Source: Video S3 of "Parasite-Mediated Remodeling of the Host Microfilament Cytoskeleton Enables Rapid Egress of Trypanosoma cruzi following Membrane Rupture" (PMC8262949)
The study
The authors study the late part of the cycle of the protozoan parasite Trypanosoma cruzi inside cultured mammalian cells, and how the parasites leave the host cell. They use live confocal imaging, electron microscopy and actin staining.

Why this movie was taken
It tests the state of the host cell's plasma membrane late in infection. The cells are infected with trypomastigotes; from the text they are Vero cells (monkey kidney line), probably with the G strain, though the caption does not say so. Three panels show the same field: left, transmitted light (DIC); middle, green, CMFDA, a dye that becomes fluorescent and membrane-impermeant in the cytosol; right, red, propidium iodide in the medium, which enters only cells with a compromised membrane and fluoresces on binding nucleic acids. The dish has an engraved locating grid, probably the thick lines in DIC. 85 frames; the printed clock runs from 0 to 33 min 33 s, about 24 s per frame if evenly spaced. Scale bar 20 µm.

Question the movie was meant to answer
Does the host cell membrane's permeability change during the recording, and if so when, relative to what the parasites do?

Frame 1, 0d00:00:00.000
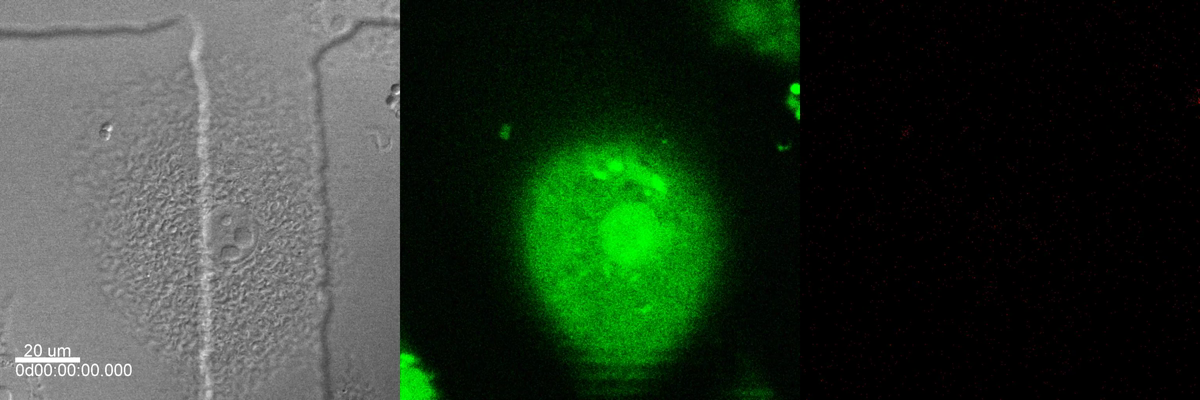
The host is a single, widely spread mammalian cell, probably Vero, late in *T. cruzi* infection. In this parasite's cycle, trypomastigotes invade, escape their vacuole and multiply in the cytosol as amastigotes, then turn back into motile trypomastigotes that must get out past the host's cytoskeleton and plasma membrane. The experiment asks whether that membrane becomes leaky before, during or after exit. CMFDA is trapped in living cytosol by esterase cleavage and thiol coupling, so its loss would report leakage of cell contents, although small molecules could pass before dye-labelled proteins do. Propidium iodide tests the opposite direction, since it should light up the nucleus and parasite DNA if it gets in.

At the start the barrier is holding: the host retains CMFDA throughout its body and shows no propidium signal above background. Its cytoplasm is densely granular around a single nucleus with prominent nucleoli, which fits a heavy parasite load, though one still frame cannot resolve the parasites' stage or motility. The nucleus is brighter in CMFDA than the cytoplasm, probably because small labelled molecules enter it freely while packed parasites and organelles dilute the cytosolic signal. The few brighter bodies near it could be dye-rich compartments or labelled parasites.

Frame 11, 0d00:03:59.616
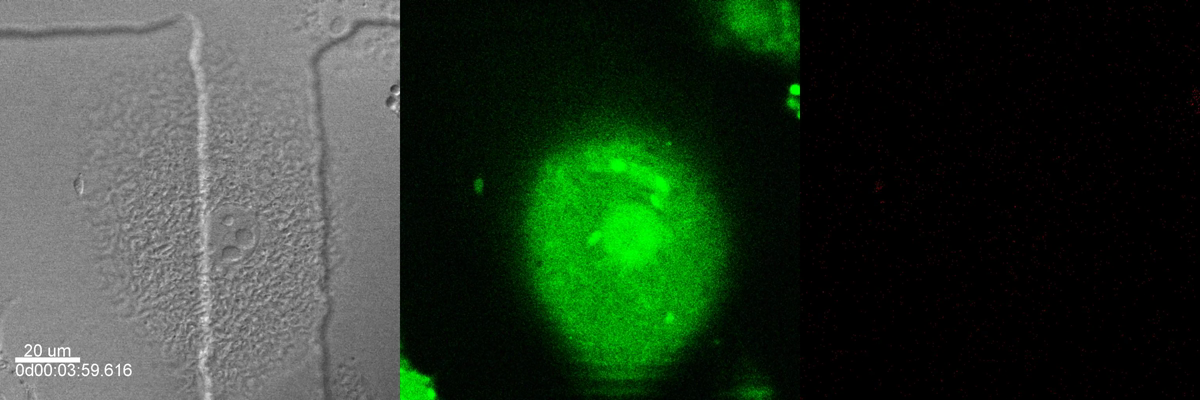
The host membrane still holds while a whole load of motile parasites is probably at work beneath it. Small, dye-bright bodies a few micrometres long now appear beside the nucleus and elsewhere in the cytoplasm, at new places and angles from one time point to the next. They are not alone: in DIC the fine texture of the entire cytoplasm is rearranged every 24 seconds, while the nucleus keeps its pattern. Host organelles rarely move so widely, so these are most likely differentiated, flagellum-driven trypomastigotes. Amastigote flagella also beat inside cells, but that stage is considered nonmotile (PMC10128032). The bright arc near the nucleus stays put, so it is probably a dye-rich host compartment and the movers parasites.

A free body beside the dome also shifts position and shape, but none is seen crossing the membrane. The host keeps its CMFDA and its nucleus excludes propidium. The free body carries a propidium-channel speck although it holds far less CMFDA than the nucleus, which shows almost none; bleed-through cannot explain that, so this body is probably leaky. Parasite movement therefore precedes any detectable leak of the host.

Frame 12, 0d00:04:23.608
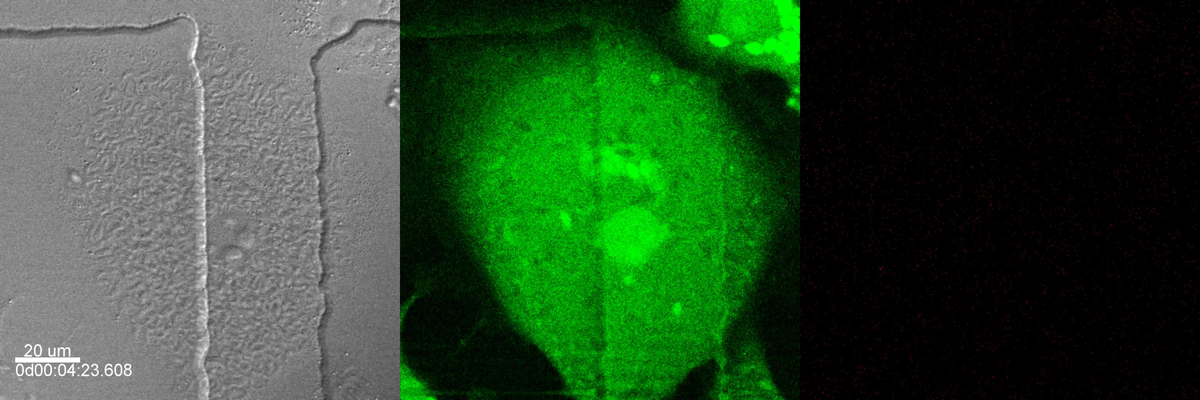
The host has probably not spread in these 24 seconds. The optical section has dropped toward its base, as the nucleus blurs in DIC while the grid sharpens, and CMFDA now fills a much broader footprint. That reveals a widely adherent cell with a thin, dye-filled margin beyond the dome seen earlier. So the host still keeps cytosol to its edges and stays attached, with no retraction or blebbing and no propidium in its nucleus: the barrier holds.

DIC shows this basal cytoplasm densely packed with short, wavy profiles, fitting many slender, differentiated parasites, though their stage is not resolved. A bright body beside the nucleus lies farther away and at a new angle, but because the plane changed it could be a different parasite, so this interval adds little evidence of motility.

The mobile body beside the dome sits at this thin margin, probably above it, so it may be over the host rather than clear of it.

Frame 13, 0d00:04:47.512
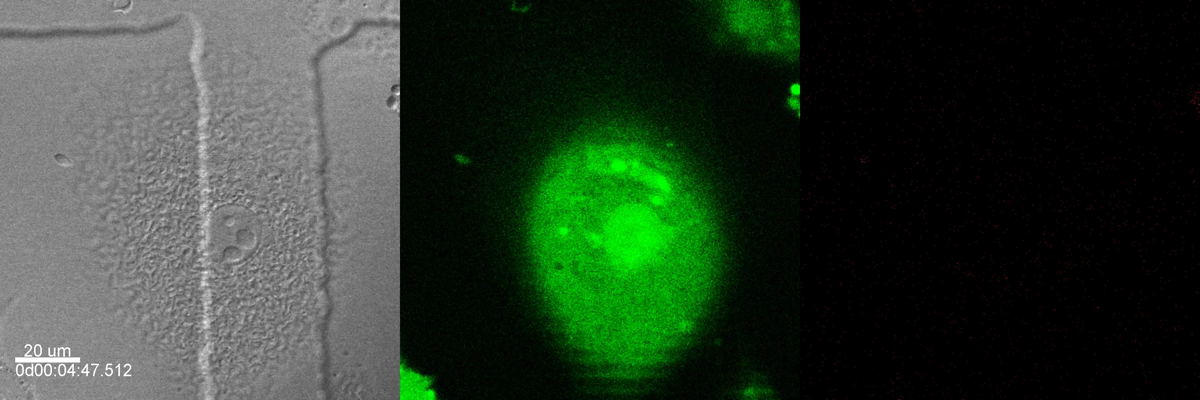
The host has not shrunk or lost dye. The optical section has risen back into the cell body, bringing the nucleus and its nucleoli into focus, so the thin, dye-filled margin now lies below the plane. Within the dome, the cytoplasm and nucleus remain strongly CMFDA-positive and the nucleus still excludes propidium. A sudden leak would be expected to dim the nucleus too, so the membrane is probably still intact.

The dye-rich arc beside the nucleus reappears in its earlier place, supporting a host compartment, although its brightest spots could include parasites lying against it. Small bright bodies between the arc and nucleus, and farther out in the cytoplasm, are arranged differently, but the focus change again prevents a firm claim of swimming.

The free body near the host has moved several micrometres and is sharp at this higher level, supporting its position above the thin margin. Its faint propidium-channel speck still says nothing about host permeability. No exit is visible.

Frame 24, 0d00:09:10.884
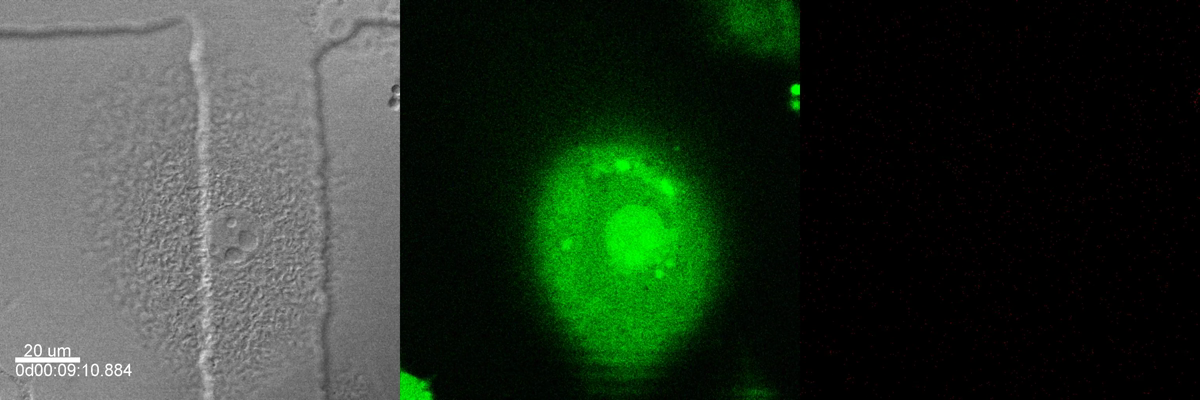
The host membrane holds for another four minutes while bodies keep being rearranged inside. The nuclear plane is now more stable, so the evidence for movement strengthens. Slender, dye-bright bodies appear beside the nucleus, at the dome's edge and later on the nucleus's opposite side, while the arc stays anchored. These are most likely motile trypomastigotes passing through a thin optical section. Small dye-excluding spots also change place, perhaps vesicles pushed by parasite traffic.

The host nucleus stays CMFDA-bright and propidium-negative. The cytoplasm's slightly smaller outline at the end is probably a focus effect, since the neighbouring cell dims too.

The free body moves steadily away and out of the field at roughly 0.3 µm/s, against a mean near 8 µm/s for swimming trypomastigotes (PMC7522242). It still carries its propidium-channel speck, much stronger than the signal of the brighter host nucleus, so it is probably a damaged parasite drifting. The body seen at the dome's edge is not evidence of exit, because the thin host margin extends beyond it.

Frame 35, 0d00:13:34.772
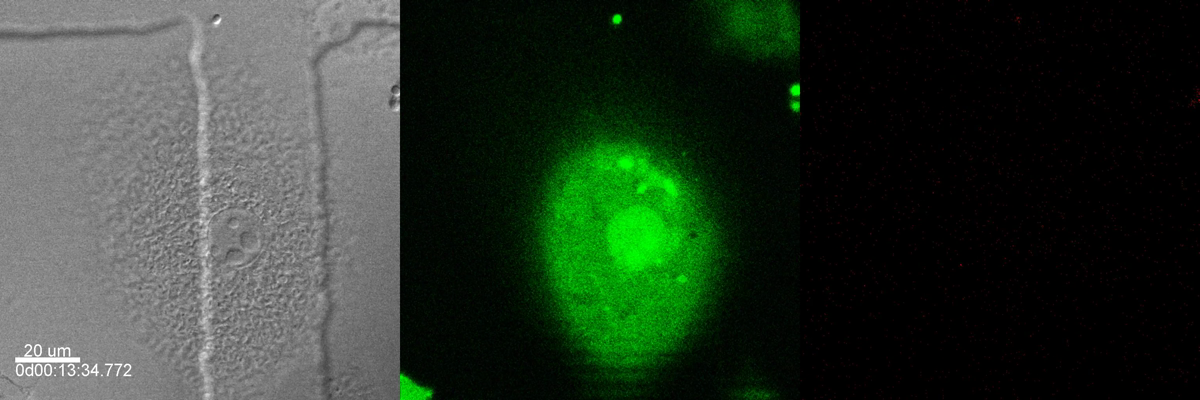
The host stays sealed through more than four further minutes of parasite traffic. Small, dye-bright bodies, some clearly elongated, turn up near one flank of the dome, then beyond the nucleus toward the opposite flank, often at new angles. Individuals cannot be followed between time points, but motile trypomastigotes still fit best. The nucleus and arc hold their places, so these parasites are probably moving through cytoplasm whose larger organization persists. A short bright hook now beside the arc could be a parasite against it or part of the compartment in a new section.

The nucleus keeps CMFDA and excludes propidium. The dome's outline broadens and narrows together with the neighbour's brightness, so most of that is focus. At matched focus, however, the flank facing away from the neighbour has crept inward by about 3 µm since the early frames, a slow change of shape without loss of dye.

A compact, strongly CMFDA-positive body now lies well beyond the dome, but its arrival was not seen, so it is not evidence of exit. Its propidium-channel signal exceeds that of the still brighter host nucleus several-fold, so it too is probably leaky.

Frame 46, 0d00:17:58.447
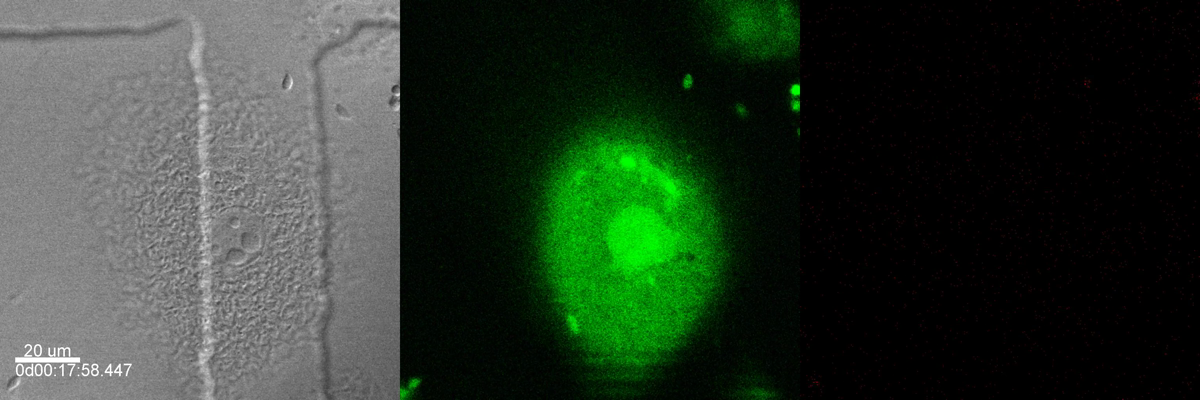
Free parasites become more numerous around the host while its membrane stays sealed. From about 15 min, CMFDA-positive, teardrop or slender bodies appear between this cell and its neighbour, at least four by 17:10, changing position and angle. Their label suggests recent dye-loaded cytosol or direct uptake, so it cannot identify their source. None is seen crossing this host's margin, and a neighbour or a cell outside the field could have released them. Another cell at the corner of the field has been pulling back and has almost left view by 17 min; parasites then pass there too. Their short profiles leave the stage uncertain, since a flagellum may be unlabelled or out of section.

The host nucleus stays CMFDA-bright and propidium-negative. Some free bodies carry propidium-channel specks too strong for their CMFDA, so part of this traffic is probably damaged parasites.

Inside, the DIC texture is still rearranged at every time point, yet two dye-bright bodies near the nucleus stay almost in place for over a minute, mainly changing shape or angle. Some parasites are probably wriggling in crowded cytoplasm and slipping through the optical section rather than travelling far.

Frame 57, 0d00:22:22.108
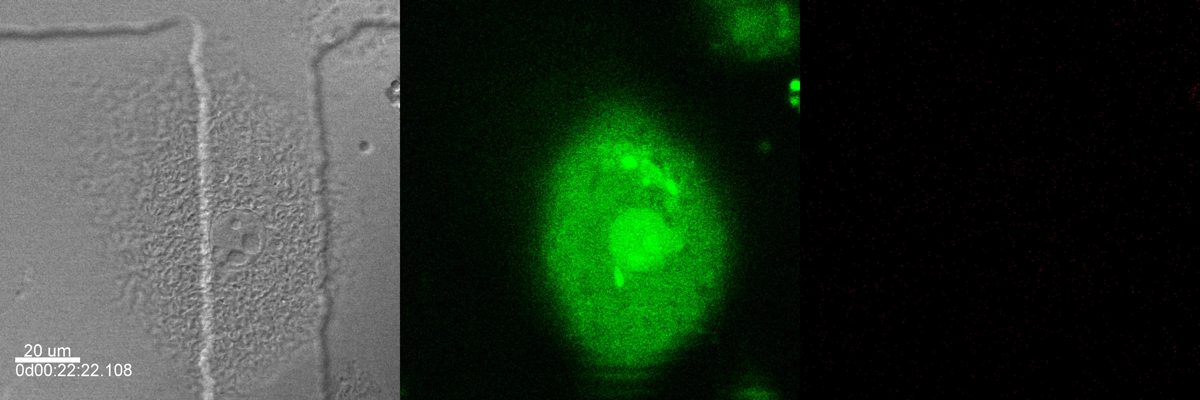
The host membrane stays sealed for another four minutes: its nucleus remains CMFDA-bright and free of propidium, and its arc stays anchored. One or two dye-bright bodies keep appearing near the nucleus. One lies within about 6 µm at 18:46, 19:10 and 19:58, missing only at 19:34, and another sits beside the nucleus from 21:34 to 22:22; both change angle sharply. If each is a single parasite, it is turning and tilting through the section more than travelling.

DIC shows cytoplasm packed with moving, wavy profiles, yet very few stand out in CMFDA. Most parasites may carry about as much dye as the cytosol and so vanish into it, with these as a brighter subset; some could even lie over the host.

The dome has slowly leaned. At matched focus its flank away from the neighbour has crept in by about 5 µm since the early frames, while the top and the flank facing the neighbour have moved out by roughly 2 to 5 µm, with little change in area. Moving parasites or host tension could do this.

Outside, the rise in free parasites proves temporary. Several regroup near the neighbouring cell until about 20 min, then most leave, and a rounder, weakly labelled body remains.

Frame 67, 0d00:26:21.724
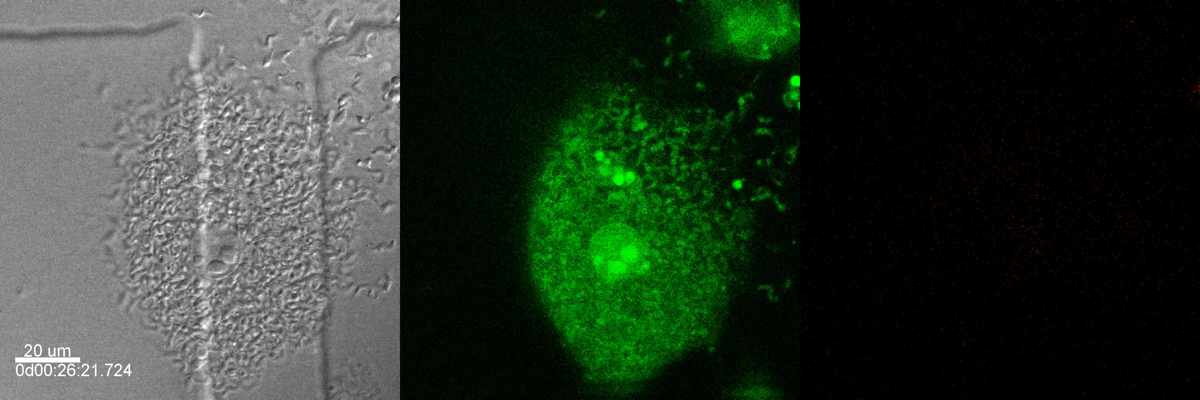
The host has ruptured, and parasites are pouring out. At 25:10 it was still sealed. By 25:34 a cluster of slender, CMFDA-positive parasites lies beyond the flank facing the neighbour, the side toward which the dome had been leaning. In that same frame the flank has already lost about a quarter of its displayed CMFDA, the nucleus begins to dim, and parasites throughout the cell stand out more in DIC. First exits and leakage therefore fall within one 24-second interval.

By 25:58 the flank merges with the swarm, pointing to this host as the source. Soluble CMFDA drains most there, leaving dark gaps between wavy parasites and haze on the far side, so the breach probably began locally. A faint propidium haze appears over this side as its CMFDA halves, so it is entry rather than bleed-through; a trace is over the nucleus by 26:22.

The nucleoplasm dims while nucleoli stay bright, probably through retained dye-bound protein. The nucleus has shifted about 8 µm away from the breach, and the arc has broken into rounded bodies by 25:58. Most parasites prove to carry CMFDA, hidden until now by the equally bright cytosol.

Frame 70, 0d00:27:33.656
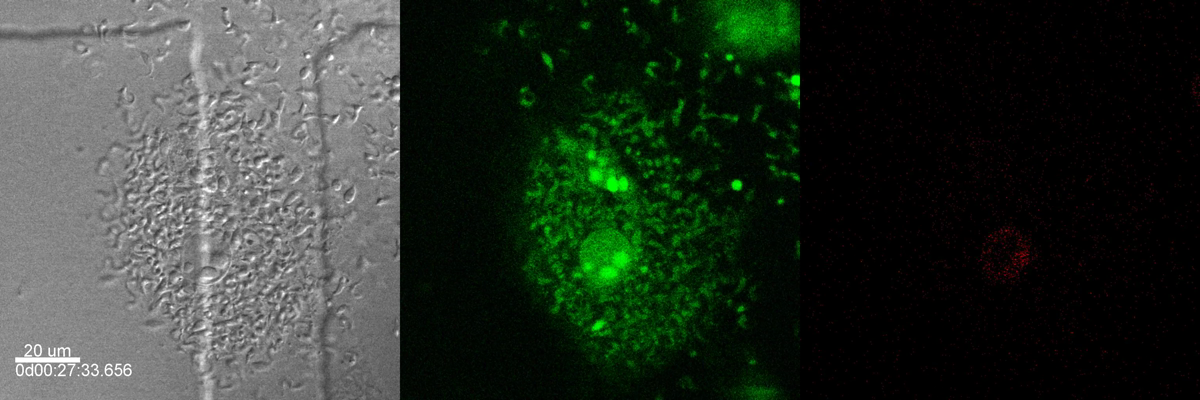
Propidium now builds up on the host's DNA, confirming that its plasma membrane is open. The trace at 26:22 strengthens at 26:45, becomes a distinct ring with an early nucleolar patch at 27:09 and is stronger by 27:33. Propidium rises while nuclear CMFDA falls, which rules out bleed-through. The ring could reflect peripheral heterochromatin binding dye first, or slow inward penetration.

Soluble cytosol meanwhile drains from the breached flank toward the far side, whose even haze breaks up into individual wavy parasites by 27:33. The nucleoplasm keeps dimming too, but nucleoli and the rounded arc bodies retain CMFDA, probably on bound proteins or within closed compartments. Faint propidium also gathers around the arc, more than before rupture at the same CMFDA brightness, so nucleic acid, perhaps RNA, has become accessible there.

More parasites scatter beyond the breached flank, yet many remain within roughly the old host outline, so losing the barrier does not free them at once; residual cytoskeleton may hold them. Nearly all scattered parasites keep CMFDA without propidium, suggesting that their own membranes are intact. The neighbour also stays dye-filled, so the rupture is specific to this host.

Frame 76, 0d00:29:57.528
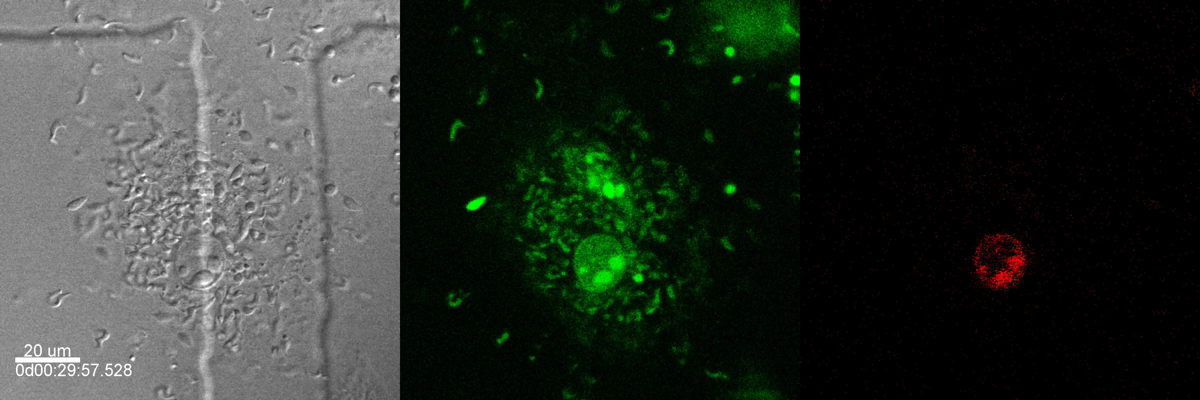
The opened host is now emptying, as its parasites disperse from the edges inward. The crowd thins and contracts toward the nucleus and the rounded arc bodies, while slender parasites appear on all sides, including the flank opposite the first breach. Exit is therefore probably no longer local, though some may have swum around from the first opening. Many still remain more than four minutes after the first exits, probably held by a residual cytoskeletal mesh or by crowding.

Propidium in the host nucleus rises almost fourfold in this interval, and the early ring gains strong patches over the nucleoli. Propidium also binds RNA, so this fits continued entry and nucleolar binding. Nuclear CMFDA declines slowly over the same time, which again argues against bleed-through. The nucleus moves only about 2 µm more, so something still anchors it and the arc.

Nearly all parasites outside the crowd keep CMFDA without propidium, although the channel did reveal leaky free bodies of similar size before rupture, so their own membranes remain sealed. One exceptionally dye-rich, spindle-shaped parasite turns and creeps about 14 µm in 70 seconds outside the crowd, matching the bright subset seen before rupture.

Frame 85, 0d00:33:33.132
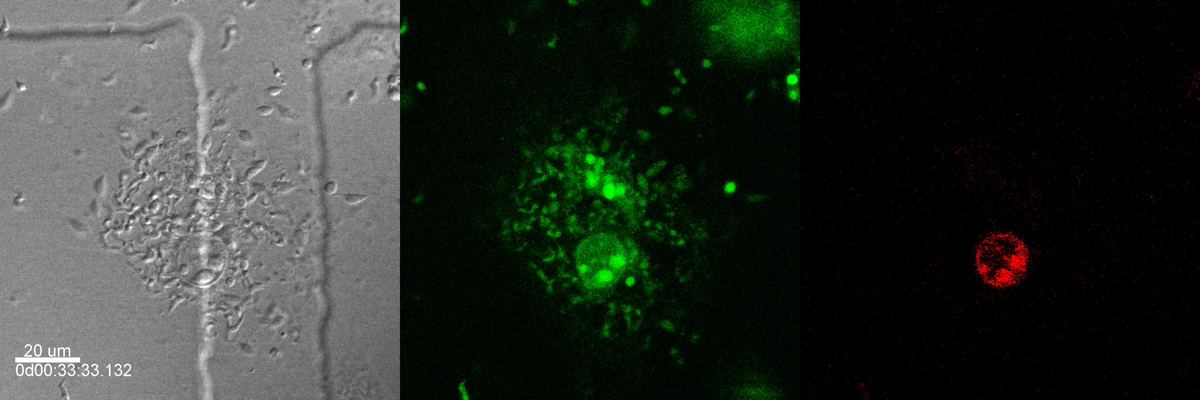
The open host keeps emptying, but slowly. Dark gaps widen among the remaining parasites while their outer limit changes little, so losses now come from within the crowd as well as its edges. Individual parasites show C- and S-shaped bends that differ at each time point, as beating trypomastigotes would, yet many remain eight minutes after the first exits. A residual cytoskeletal mesh probably still hinders them, though actin is not labelled here. The dye-rich spindle drifts about 23 µm farther and leaves the field by about 32:45.

Nuclear propidium is levelling off, rising only about a fifth more as it spreads from the rim and nucleoli across most of the nucleus. That favours slow penetration and binding over rim heterochromatin alone. CMFDA falls slightly in the nucleus and holds in the arc bodies, supporting retention on bound or enclosed material. Nearly all outside parasites stay free of propidium; one elongated body in the last frame is an exception.

Overall, the host membrane stayed sealed through at least 25 min of parasite movement. Permeability changed abruptly around the first exits, so early gradual leakage is unlikely, but whether parasites tore the membrane or used an opening is unresolved.

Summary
A mammalian host cell, probably Vero, holds a dense load of *T. cruzi* behind a sealed plasma membrane, then loses that barrier abruptly. From 0 to about 25:10 its cytoplasm and nucleus retain CMFDA and the nucleus excludes propidium, while the DIC texture of the whole cytoplasm is rearranged every 24 seconds, most likely by motile trypomastigotes. The dome slowly leans several micrometres toward the flank that later opens. Free parasites pass outside, some carrying propidium-channel signal and so probably damaged, but none visibly leaves this host. By 25:34 slender parasites lie beyond one flank, which has already begun to lose CMFDA. By 25:58 that flank has opened into a swarm, with soluble dye draining there first, so the breach was probably local before it became general. Propidium haze appears over that side at 25:58, a trace in the nucleus at 26:22, a distinct rim by 27:09, and signal over most of the nucleus by 33:33. The parasites disperse on all sides, nearly all keeping CMFDA without propidium, so their own membranes appear intact. Many remain around the host nucleus at the end, probably hindered by residual cytoskeleton.

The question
Yes: permeability changes, abruptly and together with the first exits. The movie answers this clearly for timing in one cell, but only partly for cause. Frames from 0 to 25:10 show CMFDA retention and propidium exclusion despite parasite movement, so movement precedes any detectable leak. Both the first parasites outside and the first CMFDA loss are seen at 25:34, so their order within that 24-second gap is unresolved. Propidium follows: over the breached side at 25:58, barely in the nucleus at 26:22, distinct at 27:09; entry and binding take time. Whether parasites tore the membrane or used an existing opening is unresolved.

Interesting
1. Many parasites stay near the nucleus eight minutes after rupture, still bending. A surviving actin or other cytoskeletal mesh could trap them. Retention varies: in the same study's Video S2 another host begins to open at one side and has lost most of its parasites within about four minutes. The retention here is clear; its cause is a guess. Live actin labelling, with actin-depolymerizing drugs added after rupture, would test it.

2. The dye-rich arc beside the nucleus holds through 25:34, then becomes rounded bodies by 25:58, and faint propidium later collects around it. Membrane compartments may vesiculate after calcium entry or loss of tension, and RNA-bearing membranes such as ER could bind propidium. I am confident in the change, not in the compartment's identity. Golgi, ER or lysosome markers with a calcium reporter would help.

3. The parasites differ in form and dye content: slender, wavy forms dominate the early swarm, broader spindle- or leaf-shaped bodies are clear by about 30 min, and a few are exceptionally CMFDA-rich. Some may be incompletely differentiated, or bodies may look broader because of tilt or swelling. My confidence is low to moderate. Stage-specific antibodies, kinetoplast position and three-dimensional imaging of escaped parasites would decide.

